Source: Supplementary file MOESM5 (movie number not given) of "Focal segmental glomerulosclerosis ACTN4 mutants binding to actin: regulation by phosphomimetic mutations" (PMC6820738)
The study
The authors express normal or mutant alpha-actinin-4 (ACTN4), an actin-crosslinking protein, in cultured cells. They study kidney-disease mutations in its actin-binding domain (such as K255E), the artificial mutation Y265E, and Y4/31E, which mimics phosphorylation of two tyrosines near the amino terminus. They test actin binding, location in the cell and migration.

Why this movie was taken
It appears to belong to the live-cell tracking assay. Cells, probably WM1158 human melanoma cells (podocytes are also possible), were transfected for 16 h, then imaged by fluorescence microscopy at 37 °C every 10 min for 6 h; the 37 frames fit this. The single grey channel is probably eGFP fused to the carboxyl end of ACTN4, showing where the protein is. Which ACTN4 version this cell carries is unknown. One panel, 150 by 150 pixels; no clock or scale bar.

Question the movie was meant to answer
How does a cell expressing this ACTN4 version move and change shape, and how is the fluorescent protein distributed in it over time?

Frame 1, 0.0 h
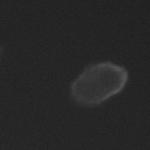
The cell is holding its alpha-actinin-4 mainly at the cortex, the actin layer beneath the plasma membrane. ACTN4-eGFP, the probable label, forms a nearly continuous rim around an oval cell, while the interior is dim and fairly even. A widefield image of a rounded cell evenly filled with protein should be brightest in its thick middle, so the rim argues for real cortical enrichment, or for spread, thicker margins rich in actin.

From other work, ACTN4 is an antiparallel dimer with an actin-binding domain at each end, so it ties filaments together. Those links must let go often enough for a cell to remodel its cortex, protrude and crawl. K255E binds actin more tightly than normal, whereas mimicking phosphorylation at tyrosines 4 and 31 weakens binding. The experiment asks how such changes alter ACTN4's location and the cell's movement, though the version carried here is unknown.

At this moment the cell is compact and smooth-edged, with no obvious lamellipodium, stress fibres or clumps of ACTN4 at this resolution. The rim is stronger at one end and along an adjoining flank, so ACTN4 is unevenly distributed. That could mark a future front, a contracting rear or simply a thicker edge; one frame cannot show direction.

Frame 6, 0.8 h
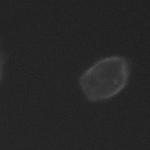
The cell is remodelling its cortex at both ends, more than it is travelling. The ACTN4-rich end pushed out slightly, then pulled in sharply within one 10-minute interval, becoming blunt and carrying its strongest ACTN4 rim. Probably myosin-driven contraction compacted the crosslinked actin there, though a sharper focus or a steeper edge could also brighten it.

That end then crept back out. Its rim is now fainter and broader, with a hazy margin beyond it, as if the cortex is loosening into a thin protrusion. Meanwhile the opposite end lost its clear rim and had a ragged, faint edge, then drew in and closed with a straighter border. The cell is thus shorter and has shifted only modestly toward the ACTN4-rich end.

Because ACTN4 was strongest when that end was withdrawn, its enrichment does not simply mark a leading edge. The rim's rearrangement within tens of minutes shows that the ACTN4-containing cortex remains remodelable. A small ACTN4 spot inside that end is too brief to interpret.

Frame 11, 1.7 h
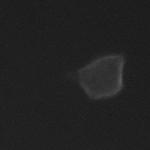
The cell is repeatedly extending and withdrawing its ACTN4-rich end, making little net headway. That end pushed out by 1.0 h, drew in by 1.2 h, partly recovered, then retracted further by 1.5 h. ACTN4 was concentrated into a strong rim at both withdrawals and was weaker during both extensions, which strengthens the link between enrichment and retraction. Probably contraction compacts the crosslinked actin there, though folding or thickening of the edge could contribute.

The two withdrawals differed. At 1.2 h the opposite end stayed put, so the cell shortened; at 1.5 h the opposite corner moved out as the ACTN4-rich edge moved in, so the body shifted back along its length, and by 1.7 h both had partly reversed.

The second retraction also changed the cortex's form: the rounded end became a straight, ACTN4-rich band between two corners, and the cell is now angular. Straight edges between corners suggest a tensed actin bundle pulling between adhesions, although adhesions are not labelled. By 1.7 h the band has weakened.

At the opposite end, a faint ACTN4 haze now extends beyond the corner, possibly a thin new protrusion. The earlier shift toward the ACTN4-rich end has not continued, so the cell has no settled front.

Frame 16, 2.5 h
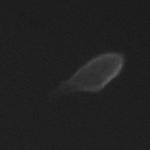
The cell is breaking its compact symmetry, elongating by pulling in one flank while extending the end opposite the ACTN4-rich band. The faint haze there at 1.7 h proved brief: by 1.8 h that end had closed behind a continuous rim. From 2.0 h the rim faded and the end pushed outward, now reaching well beyond the body as a tapered, ACTN4-poor extension. Because the opposite end has stayed almost in place, this is probably a new protrusion, not a tail left behind by an advancing body.

The fastest change came between 2.2 and 2.3 h, when the flank beside the ACTN4-rich band collapsed inward. ACTN4 formed its strongest line along that withdrawn edge, then weakened by 2.5 h, repeating the link with retraction. Probably an adhesion released and contraction compacted the crosslinked cortex there, perhaps helping drive cytoplasm toward the weaker-rimmed end. A candidate front now exists, but the body has not yet followed it.

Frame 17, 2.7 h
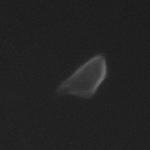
The cell has now pulled its rear in, and its body is following the candidate front for the first time. Within 10 minutes the ACTN4-rich end retracted by roughly a quarter of the body's length, changing from a rounded cap to an angular edge. The cell became shorter, because the front of the extension stayed nearly in place while the rear came in, so this is not simply the whole cell drifting.

ACTN4 again brightened and broadened into a band along the withdrawn edge, the fourth such retraction at this end, besides the flank's collapse. Probably rear adhesions released and myosin compacted the crosslinked cortex, although a thicker, rounder edge would also look brighter.

At the opposite end, the body moved forward almost as far as the rear did and filled most of the extension, whose base widened and gained ACTN4. Probably contraction pushed cytoplasm and cortex into it. Only its faintest outermost part is no longer visible, having withdrawn or thinned below detection. The body's shift therefore comes from rear retraction and filling of the extension, not from further extension, and the front may not last.

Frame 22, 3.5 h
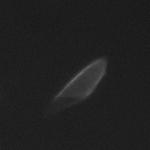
The cell has re-extended the same end, so its polarity outlasted the filling of the first extension. That end was blunt at 2.8 h, then sent out a faint haze at 3.0 h and a narrow, tapered extension by 3.2 h. By 3.5 h this had broadened into a sheet across the cell's front. The sheet is much dimmer than the body, from which it is sharply divided; it is probably a thin lamella pushed out by actin assembly, and thinness alone could explain its low ACTN4 signal. Part of its side margin is slightly brighter than the sheet just behind it, so a little ACTN4 may line that edge.

The rear tip has hardly moved, so the cell is lengthening and narrowing more than travelling. The rear flank's ACTN4 band peaked at 2.8 h, when that edge moved in only slightly, then weakened, while the long flank drew in slightly and gained a sharp, smooth ACTN4 line. That line persists with little retraction, so enrichment does not mark withdrawal alone; it probably also marks a tensed cortical bundle that restrains the sides and favours protrusion at the front.

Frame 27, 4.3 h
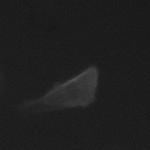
The cell is now moving its body into the front, turning a thin extension into real, though slow, displacement. The sharp border between dim sheet and body persisted at 3.7 h, blurred by 3.8 h and was gone by 4.0 h as the body filled the sheet. Meanwhile the front tip kept extending, narrowing and turning away from its earlier axis. The rear tip held until 4.0 h, then retracted within 10 minutes; probably its adhesions gave way under tension. ACTN4 brightened only slightly there, so strong enrichment does not accompany every retraction.

The flank opposite the long ACTN4 line spread a faint margin from about 4.0 h, which had filled by 4.3 h, making the cell triangular. The line itself straightened, then weakened at 4.3 h as a small faint protrusion appeared beyond it. This fits a tensed cortical bundle that suppresses protrusion until it loosens, although the two changes came together and do not show which led. The dimmer, more even body probably reflects thinning as it spreads: the cell's total ACTN4 signal stayed within about 5% over this interval while its outline widened, so protein was spread out, not bleached, though focus could add to the softness.

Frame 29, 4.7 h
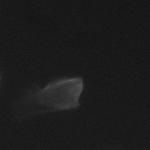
The cell is hauling its rear toward the front while the front spreads sideways, so it now travels by coordinated rear retraction. The rear edge withdrew in both 10-minute steps, more in the first. Its two corners behaved differently: one kept moving in, while the other nearly stopped after 4.5 h, and the edge between them became concave. Probably a remaining adhesion holds the second corner while contraction pulls the edge inward.

ACTN4 strengthened along this edge by 4.5 h and remained as a broader band at 4.7 h, again accompanying retraction. The cell's total ACTN4 signal has stayed steady, so the body's renewed brightness reflects protein gathered by shortening and thickening, though focus may contribute.

The narrow front has opened into a broad, very faint sheet, probably a thin lamella. The small protrusion on the long flank merged into an outward bow. The ACTN4 line curved with it and is strongest near the rear, which suggests that restraint has eased toward the front.

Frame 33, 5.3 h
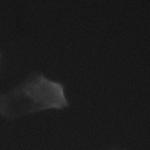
The cell released one rear corner and pulled its body further into the lamella, in a burst rather than by steady crawling. The rear held almost still until 4.8 h and edged in by 5.0 h. By 5.2 h the corner at the end of the long ACTN4 line had withdrawn sharply, by about a fifth of the body's length, while the other moved less and then stayed put as a pointed tip. Probably the first corner's adhesions failed while the second's still held.

ACTN4 was redistributed with this release. A faint sheet had begun to spread ahead of the flank line's front end by 4.8 to 5.0 h, while the line behind it was still clear. Only by 5.2 h did the line break up, and ACTN4 now concentrates along the withdrawn rear edge. Protrusion here therefore started before the line weakened. The sheet may simply grow where the bundle ends, or it may help dismantle the bundle; the bundle did not have to loosen first.

The dim front sheet reaches the field edge, where the signal is stronger at 5.3 h; this may be its thicker leading margin or a neighbouring cell.

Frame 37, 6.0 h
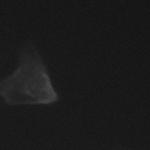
The cell is turning: it builds a second front from the flank that earlier loosened, roughly at right angles to its old one. By 5.5 h the released rear corner had flattened and a strong, straight ACTN4 line ran to the pointed tip, probably a newly tensed bundle. From 5.7 h a faint sheet grew beyond the line's other end, extending furthest by 6.0 h as the line weakened. This again fits ACTN4-rich bundles restraining edges while thin, actin-driven sheets advance where they are absent.

The pointed tip held until 5.8 h, then withdrew, probably as its adhesions failed. The opposite flank gained an ACTN4 line and straightened as the old lamella's nearby corner drew in, though part of that lamella lies outside the field. The lamella's margin is now continuous with the cell's outline, favouring its own thicker edge over a neighbour at 5.3 h.

ACTN4 thus remains redistributable as the cell repolarizes, but without the construct's identity this cannot be assigned to any mutation.

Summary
The cell moves by letting a thin front advance while its contractile cortex restrains the sides and periodically pulls in the rear. At 0.0 h it was a compact oval with a nearly continuous rim of ACTN4-eGFP (the probable label). Until about 1.7 h it extended and withdrew its ends with little net travel, becoming angular. From 2.0 to 2.5 h it extended one end and collapsed a flank; at 2.7 h it retracted its rear and its body filled most of that extension. The same end then grew a dim sheet by 3.5 h, while a sharp ACTN4 line held its long flank. The body filled the sheet by 4.0 h, and the rear followed in bursts near 4.2, 4.5 and 5.2 h; with the one at 2.7 h, these four 10-minute steps made about half of the net displacement. From 5.7 h a second front grew from a flank where the ACTN4 line had weakened. Probably actin assembly drives the sheets, and myosin tension on ACTN4-crosslinked bundles drives withdrawal; neither actin nor myosin was labelled.

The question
The movie answers this partly. It shows clearly that this cell is motile and repolarizes: its body moved about one starting cell length, mostly after 2.5 h, changing from oval (0.0 h) to angular (1.7 h), elongated (3.5 h), broad-fronted (4.7 h) and triangular with a new front (6.0 h). The fluorescent protein stayed enriched along cortical edges, notably withdrawn or straight ones, and was dim in advancing sheets. It rearranged within 10 to 20 minutes while the cell's total signal stayed steady, so these changes are redistribution, not bleaching or new synthesis. The movie cannot say whether dim sheets are poor in ACTN4 or simply thin, how fast molecules unbind, or whether a mutation matters, because the construct is unknown and there is no scale. The study's four companion movies show other cells, also without a stated construct: one likewise keeps its signal along a trailing edge behind a dim sheet, but another carries a bright, ruffled rim at its advancing end. The pattern here is therefore not shared by all the cells filmed, and single cells cannot assign it to a mutation.

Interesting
1. The cell protruded near ACTN4 lines as they weakened (4.3 and 5.7–6.0 h), but near 5.0 h a sheet began ahead of a line's end before that line broke up at 5.2 h. Bundles may locally suppress protrusion, or protrusion may dismantle them. I am moderately sure of the association, not the cause. Faster imaging with an actin marker, plus local laser cutting of a bundle or light-activated Rac, could establish the order.

2. The cell released its two rear corners separately (4.5–6.0 h), and the edge between them became concave. Uneven adhesion strength may set the timing and direction of turns. Confidence is moderate for separate release, low for a role in turning. Paxillin imaging and traction-force microscopy, with and without myosin inhibition, would test it.

3. The cell kept a sharp boundary between its body and the dim sheet at 3.5–3.7 h, with part of the sheet's side margin slightly brighter than the sheet itself, then lost the boundary by 4.0 h as the body filled in. This could be a thickness step or an actin arc that temporarily holds back the body. Confidence in its cause is low. A cytosolic volume marker imaged alongside ACTN4 and actin would separate these.

